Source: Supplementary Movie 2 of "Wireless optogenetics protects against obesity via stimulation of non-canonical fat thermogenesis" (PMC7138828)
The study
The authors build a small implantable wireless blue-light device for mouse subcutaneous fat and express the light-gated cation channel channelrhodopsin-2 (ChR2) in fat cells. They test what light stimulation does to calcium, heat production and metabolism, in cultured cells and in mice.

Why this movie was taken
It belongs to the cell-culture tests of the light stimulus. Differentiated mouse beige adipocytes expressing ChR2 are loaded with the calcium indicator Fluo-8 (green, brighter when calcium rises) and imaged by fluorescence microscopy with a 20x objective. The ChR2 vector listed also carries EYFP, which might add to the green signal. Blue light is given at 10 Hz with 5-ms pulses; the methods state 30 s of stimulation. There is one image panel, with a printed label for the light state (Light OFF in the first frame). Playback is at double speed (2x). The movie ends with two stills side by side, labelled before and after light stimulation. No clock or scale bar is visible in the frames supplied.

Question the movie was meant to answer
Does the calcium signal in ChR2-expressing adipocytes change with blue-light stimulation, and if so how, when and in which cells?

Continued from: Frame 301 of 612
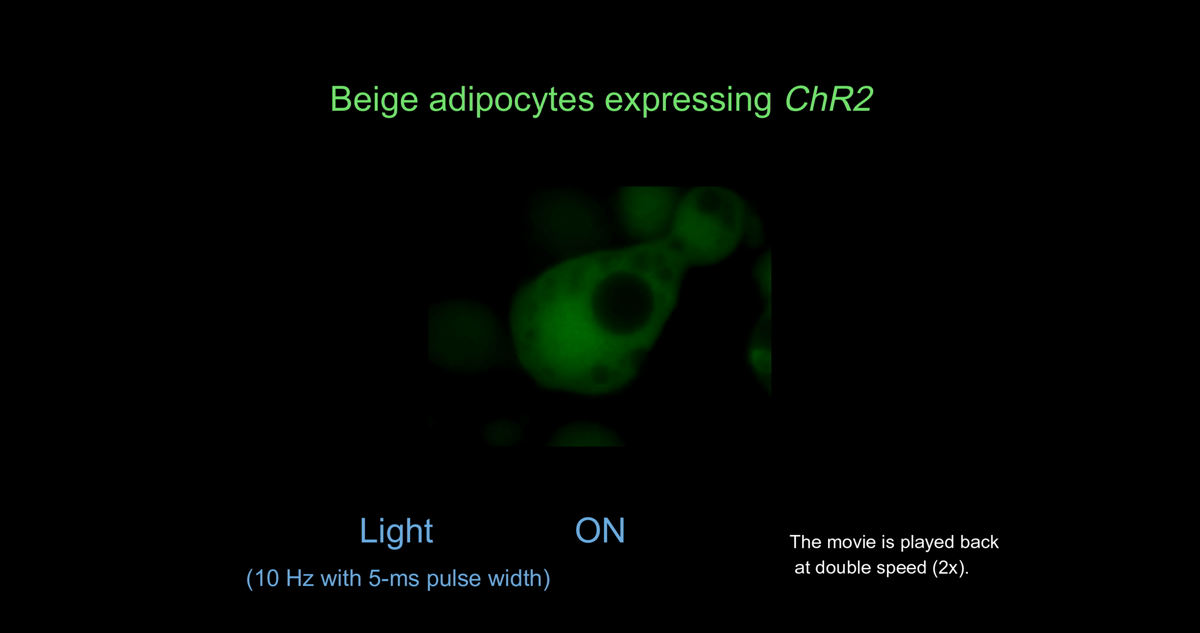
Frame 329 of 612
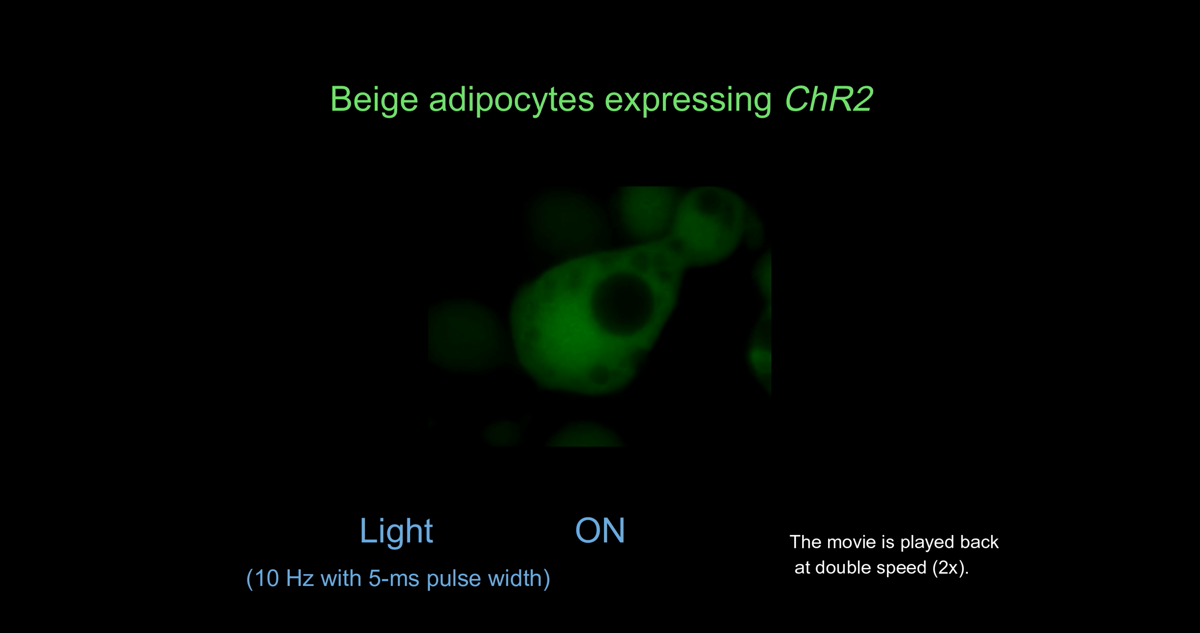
The large central adipocyte's slow Fluo-8 climb is beginning to flatten, with a further gain of only about 2 to 3% during continued pulses. The touching neighbour slips down by a per cent or two, and the brightest neighbour goes on dimming. No spike or front appears in any of them. If the central climb is calcium, entry and removal are probably coming closer to balance at a higher level. SERCA and plasma-membrane pumps work faster as calcium rises, and ChR2 is known from other work to pass less current after its initial peak, so either could cap a rise. Nothing here separates these two.

Because the climb was already under way with the light off, its slowing is no clearer a sign of ChR2 than its rise was. A focus drift that is slowing would look the same. The droplets keep their size and arrangement, so no lipid loss is visible on this timescale.

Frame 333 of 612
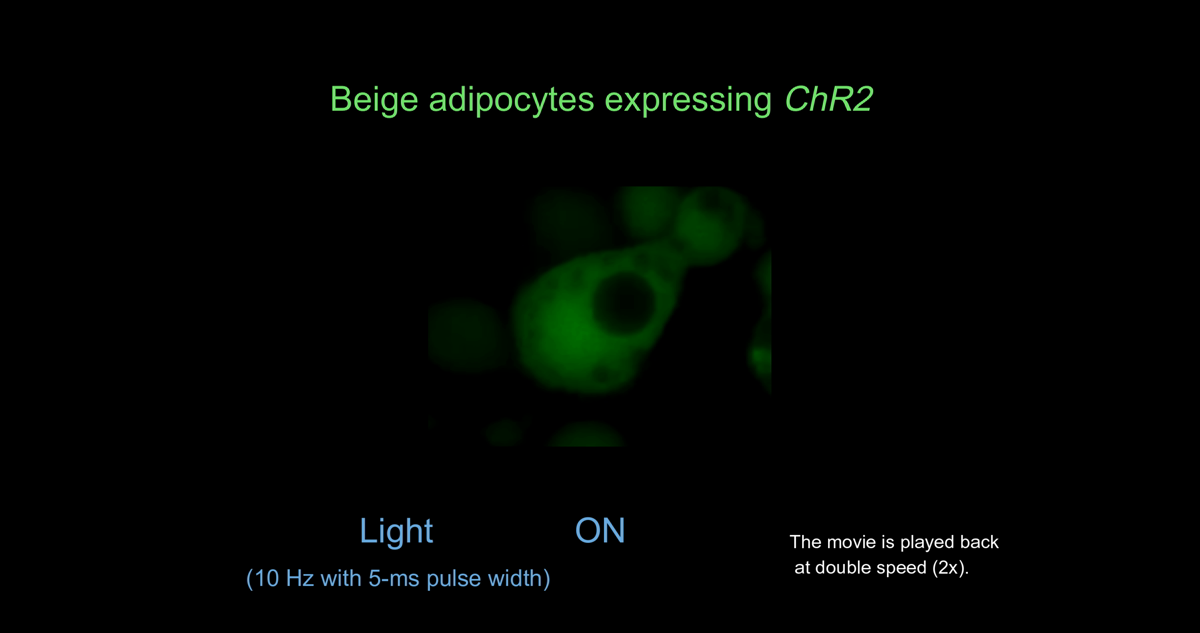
The adipocytes show no new calcium response here. Fluo-8 jumps once in every cell, including the faint out-of-focus ones, and is back at its earlier level within two movie frames. Like the earlier shared flashes, this is best read as a stimulus pulse adding excitation to Fluo-8 or EYFP. SERCA and plasma-membrane pumps would be unlikely to clear a real calcium load that quickly and at the same moment in separate cells.

The central cell's margin and small droplets look softer just after the flash, with no measurable swelling, contraction or droplet loss. Video compression after a sudden brightness change could do this, as could a passing focus change. Its level is within about 1% of that before the flash, so no calcium residue is evident. The flashes mark when stimulus light reaches an exposure; they do not measure how much calcium ChR2 admits.

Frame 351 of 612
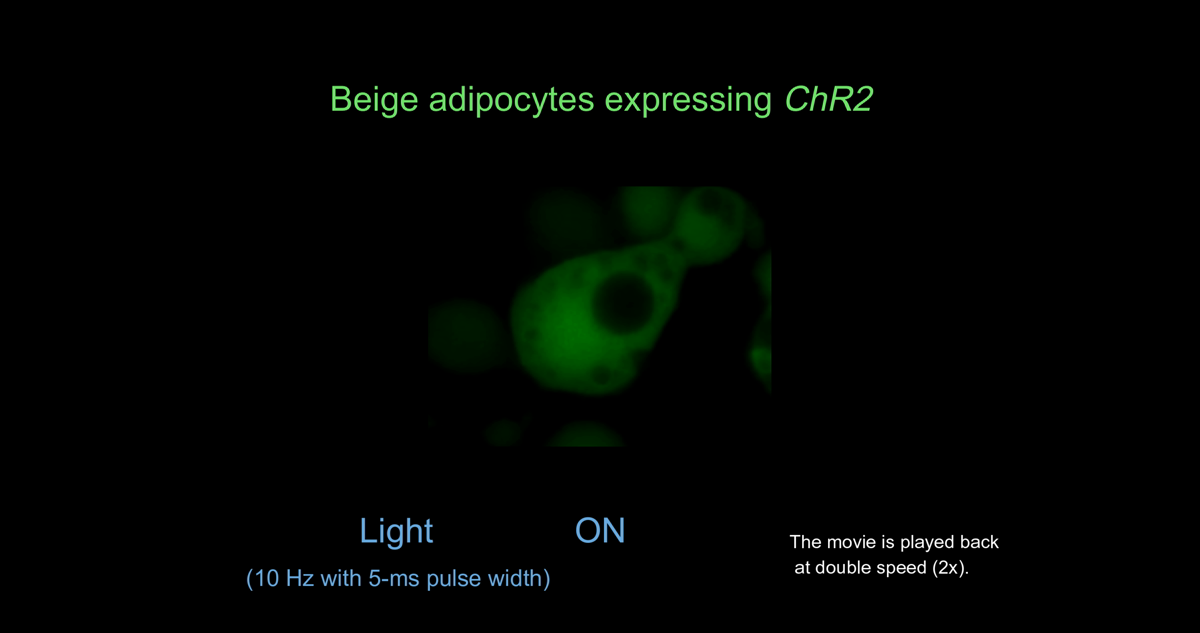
The large central adipocyte holds its Fluo-8 roughly level as the pulses continue, apart from one faint brightening near frame 337. That change is only about 5 to 7%, is shared by every cell, and is gone almost at once. It is probably a weaker version of the earlier flashes, with less stimulus light falling within an exposure. Neither this nor the preceding large flash leaves a decaying tail, which a real calcium load would probably have left while SERCA and plasma-membrane pumps cleared it.

The touching neighbour slips slightly and the brightest neighbour dims, in keeping with their drift. If the central cell's long climb was calcium, entry and removal now look close to balance, with no spike or wave from store release. A focus drift that has settled would look the same.

The small droplets along the central cell's margins regain crisp edges in the same places, so their brief softening was optical or due to compression, with no droplet loss.

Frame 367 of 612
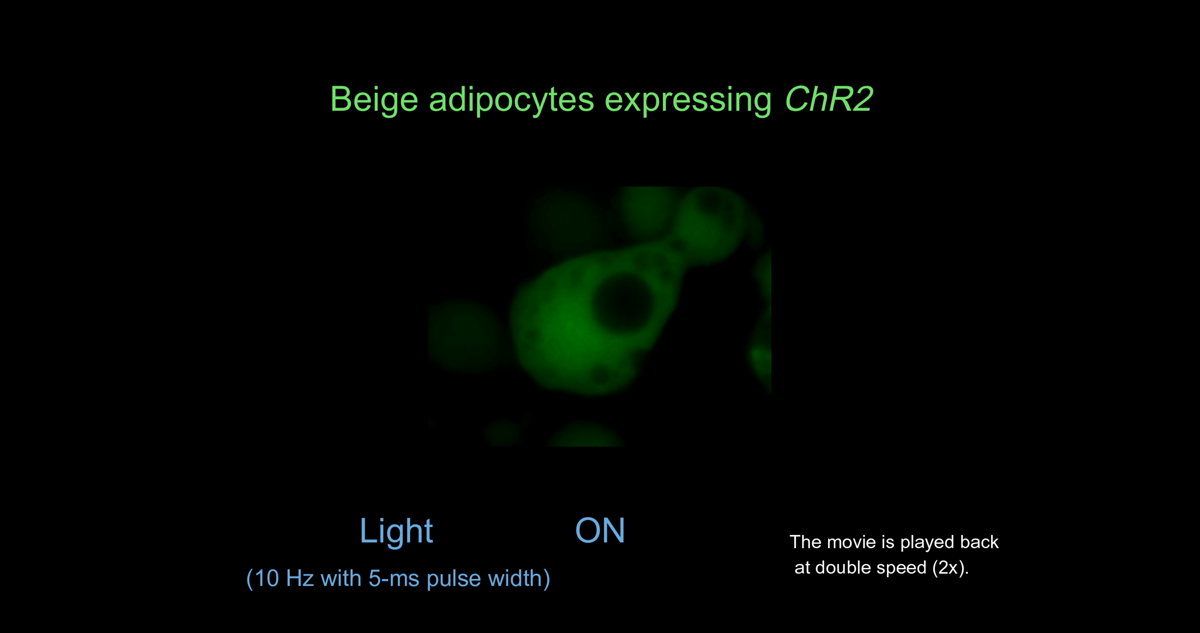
The adipocytes still show no sustained calcium response. Fluo-8 flashes once in every cell near frame 353, the faint out-of-focus ones included, and is back at its earlier level within about two movie frames. This flash adds only about 30 to 40%, against 60 to 90% for the large ones, and the reduction is shared by all cells. A pulse falling only partly within an exposure, or frames blended in making the video, would explain that; calcium release would not be expected to scale down together in separate cells.

The flash leaves no decaying tail and passes no front along the contact between the central cell and its neighbour. It comes about 20 movie frames after the last large flash, again near the shorter of the two common gaps.

Between flashes the central cell stays level, as if any calcium entering through ChR2 is matched by buffering and by SERCA and plasma-membrane pumps. The lipid droplets are unchanged.

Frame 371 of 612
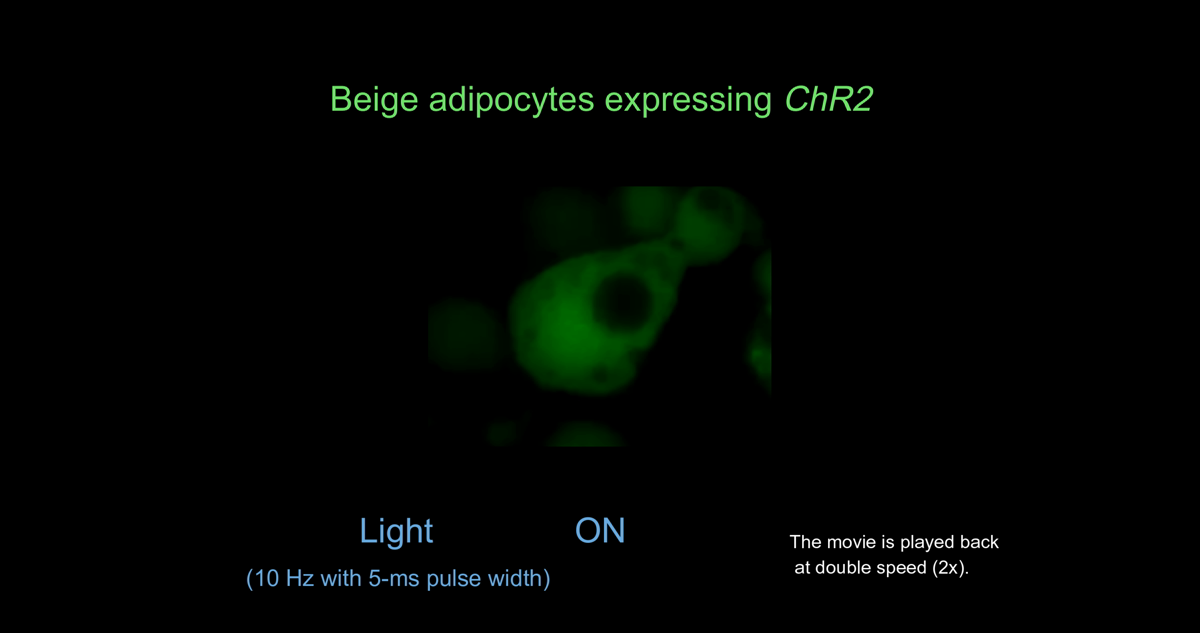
The adipocytes show another very brief shared flash, with no lasting calcium rise. Fluo-8 jumps in the central cell, its touching neighbour and the faint out-of-focus cells together, then is back at its earlier level by the current frame. This fits added excitation from the stimulus better than calcium, which SERCA and plasma-membrane pumps would probably not clear so quickly in separate cells. The flash follows the last by about 16 movie frames, close to the shorter gap seen right after light onset, so a slow beat between pulses and camera exposures remains plausible.

Afterwards the thick cytoplasm beside the central cell's large lipid droplet is no brighter than before the flash, and the neighbours are level or slightly dimmer. No calcium residue is therefore evident in any cell. The droplets soften briefly, as after frame 331, which fits video compression or a passing focus change more simply than any change in the cell.

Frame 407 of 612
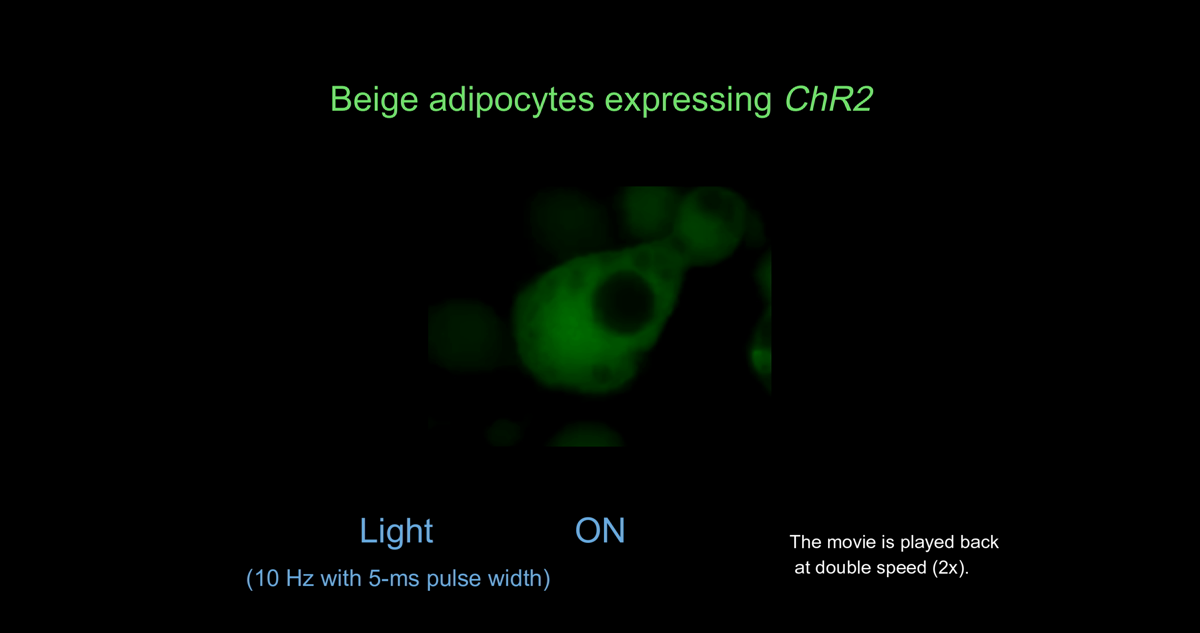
The large central adipocyte keeps its Fluo-8 level between flashes as the pulses continue, so no lasting calcium gain is visible. Every cell brightens together three times: weakly near frames 373 and 385, by about a tenth, and more strongly near 405, by about a third. Each time all are back at their previous levels within about two movie frames. Their shared timing and lack of a tail again point to stimulus light reaching the exposures in varying amounts, not to calcium that SERCA and plasma-membrane pumps would have to clear.

Between flashes the cells keep drifting apart: the touching neighbour and the brightest neighbour dim slightly, while the faint out-of-focus cells brighten slightly. No front crosses the contact between the central cell and its neighbour. Any calcium entering through ChR2 is probably being matched by buffers and pumps, but weak expression, or a channel passing little calcium, would look the same.

The small droplets soften around each flash and sharpen again in the same places, which fits compression or focus and not lipid loss.

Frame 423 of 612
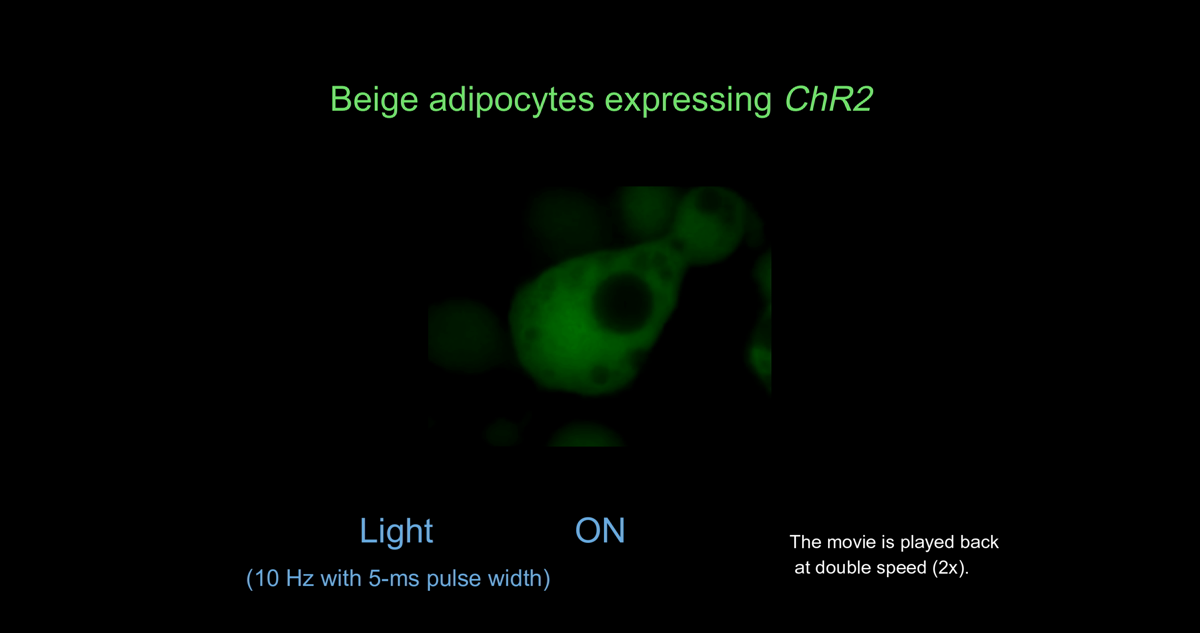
The adipocytes still show no lasting calcium rise. Fluo-8 flashes once in the central cell, its touching neighbour and the faint out-of-focus cells together, and all are back near their earlier level within two or three movie frames. Every cell brightens roughly in keeping with its own starting signal, as extra excitation would produce; a ChR2-driven rise should instead depend on each cell's expression and calcium handling.

This flash follows a weaker one by only about four movie frames, and the last equally large one by about 40. The close pair makes a calcium cause still less likely, because the signal returns fully to its level between the two flashes, leaving very little time for SERCA and plasma-membrane pumps to clear a load. It also shows that a single regular beat does not describe every flash, although uneven camera timing or frame blending could account for the pair.

Afterwards the central cell stays level, with no decaying tail and no front crossing its contact with the neighbour. Any calcium entering through ChR2 is balanced or too little to detect.

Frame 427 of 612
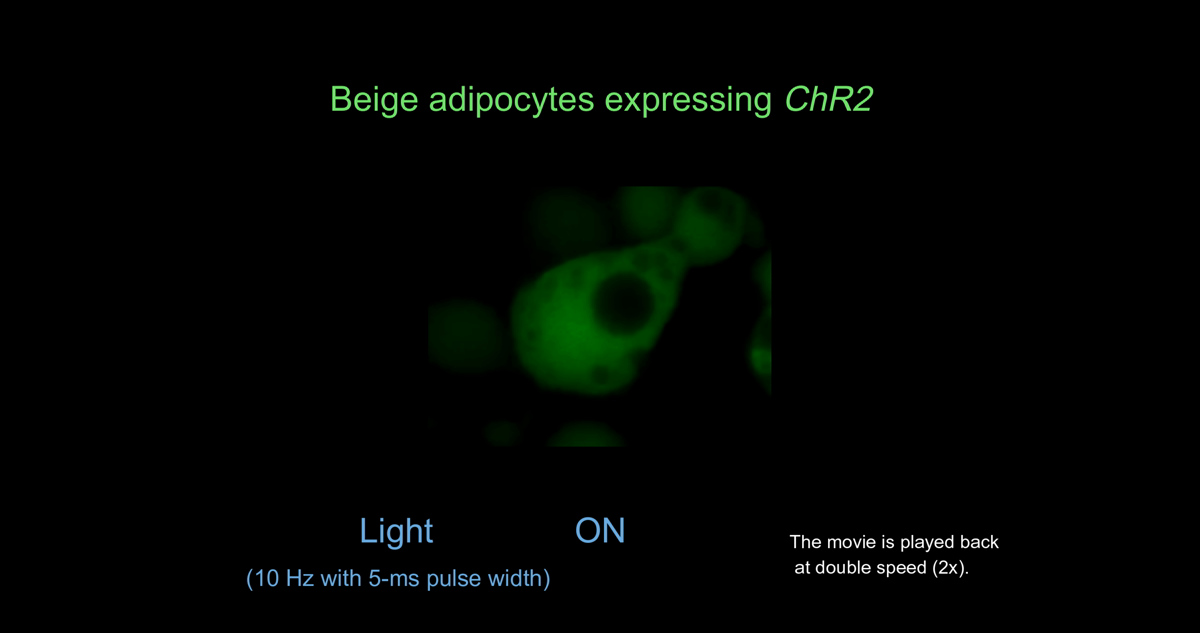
The adipocytes flash together once more without gaining a calcium load. Fluo-8 jumps in the central cell, its touching neighbour and the faint out-of-focus cells at once, and all are back at their earlier levels by the current frame. This again fits a stimulus pulse adding excitation to Fluo-8 or EYFP better than calcium that SERCA and plasma-membrane pumps would have to clear. The flash comes about 16 movie frames after the last, again near the shorter of the common gaps.

Afterwards the central cell's thick cytoplasm is at the level it held before the flash, to within its ordinary fluctuations, and so are the neighbours. No calcium residue from ChR2-driven entry can be claimed. The central cell's margin and small droplets soften slightly, as after earlier flashes, which reflects focus or video compression rather than a change in the cell.

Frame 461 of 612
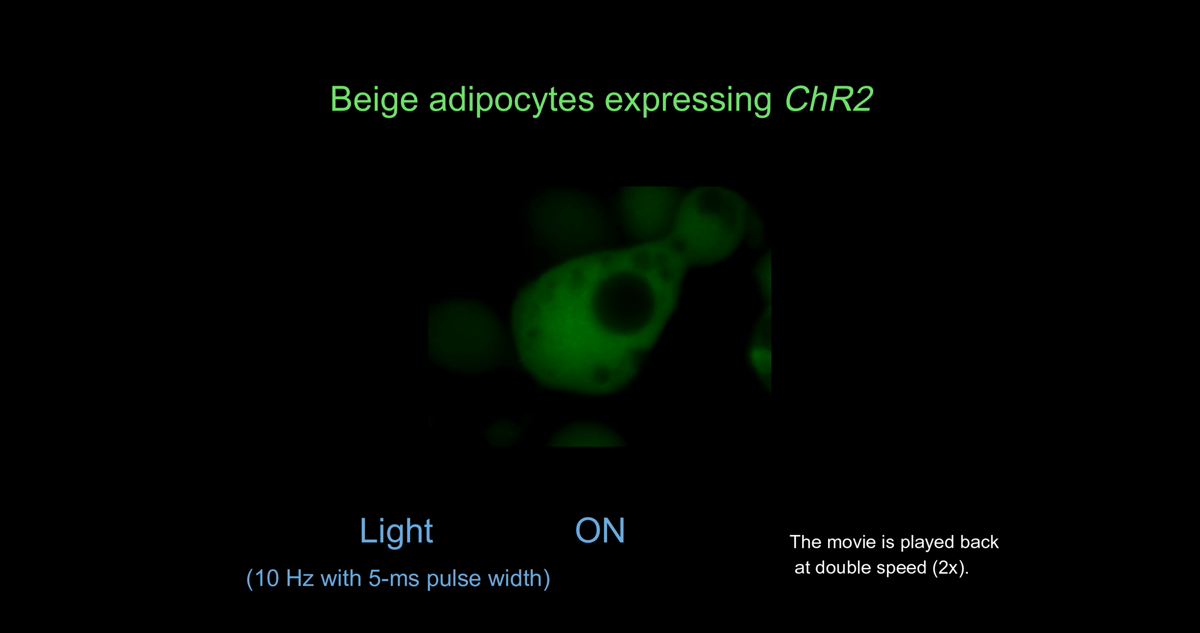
The large central adipocyte is no longer brightening in its thick cytoplasm, where Fluo-8 slips by a per cent or two while the pulses continue. The thinner cytoplasm near its upper margin gains slightly, its outer edge becomes sharper, and the faint out-of-focus cells also brighten a little. The touching neighbour and the brightest neighbour keep dimming. A calcium rise through the whole cell should lift thick and thin regions together. This redistribution fits a slow focus change, or the cell settling and spreading, better than growing ChR2-driven entry, though a small calcium change cannot be excluded.

Partway through, Fluo-8 flashes in every cell near frame 445, and again weakly near 449, returning to its earlier level after each. The first follows the last large flash by about 20 movie frames. The touching neighbour rises and falls with the central cell, without a front or tail, which again favours added excitation by stimulus pulses over calcium that SERCA and plasma-membrane pumps must clear.

The label is still ON, so recovery in the dark has not been shown.

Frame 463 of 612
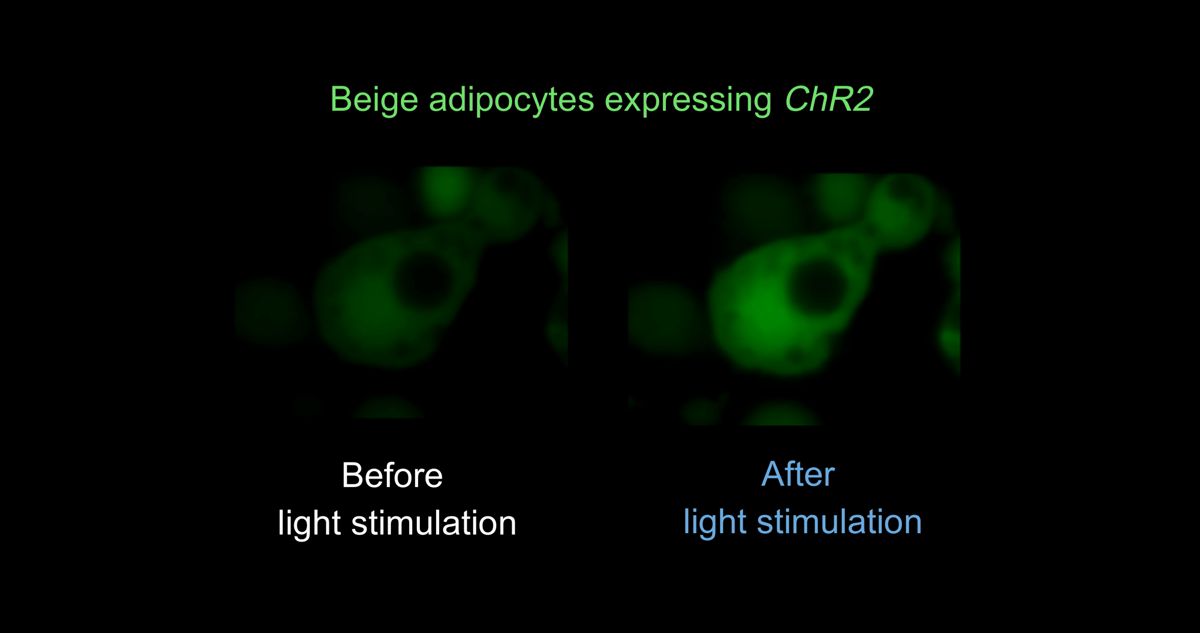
The closing stills show the large central adipocyte and the neighbour at its narrow end about twice as bright after stimulation, but they overstate any calcium rise. The after still matches the movie frame near 353 almost exactly, in pattern and in brightness, so it was apparently taken while the light was ON and during a shared flash. That flash alone adds nearly a third to these cells. The before still resembles the very start of the movie and is dimmer still in these two cells, so the comparison also includes the slow climb that ran before the pulses began.

What remains is a gain of about two thirds in the central cell and one half in its neighbour, while the bright cell beside that neighbour loses about a third. Cells moving in opposite directions cannot be explained by uniform scaling. Differing calcium entry and clearance by SERCA and plasma-membrane pumps could do it, but so could focus drift, with bleaching adding to the dimming.

The pair therefore cannot show that ChR2 stimulation caused the difference, and recovery after light is not shown. The large lipid droplet remains.

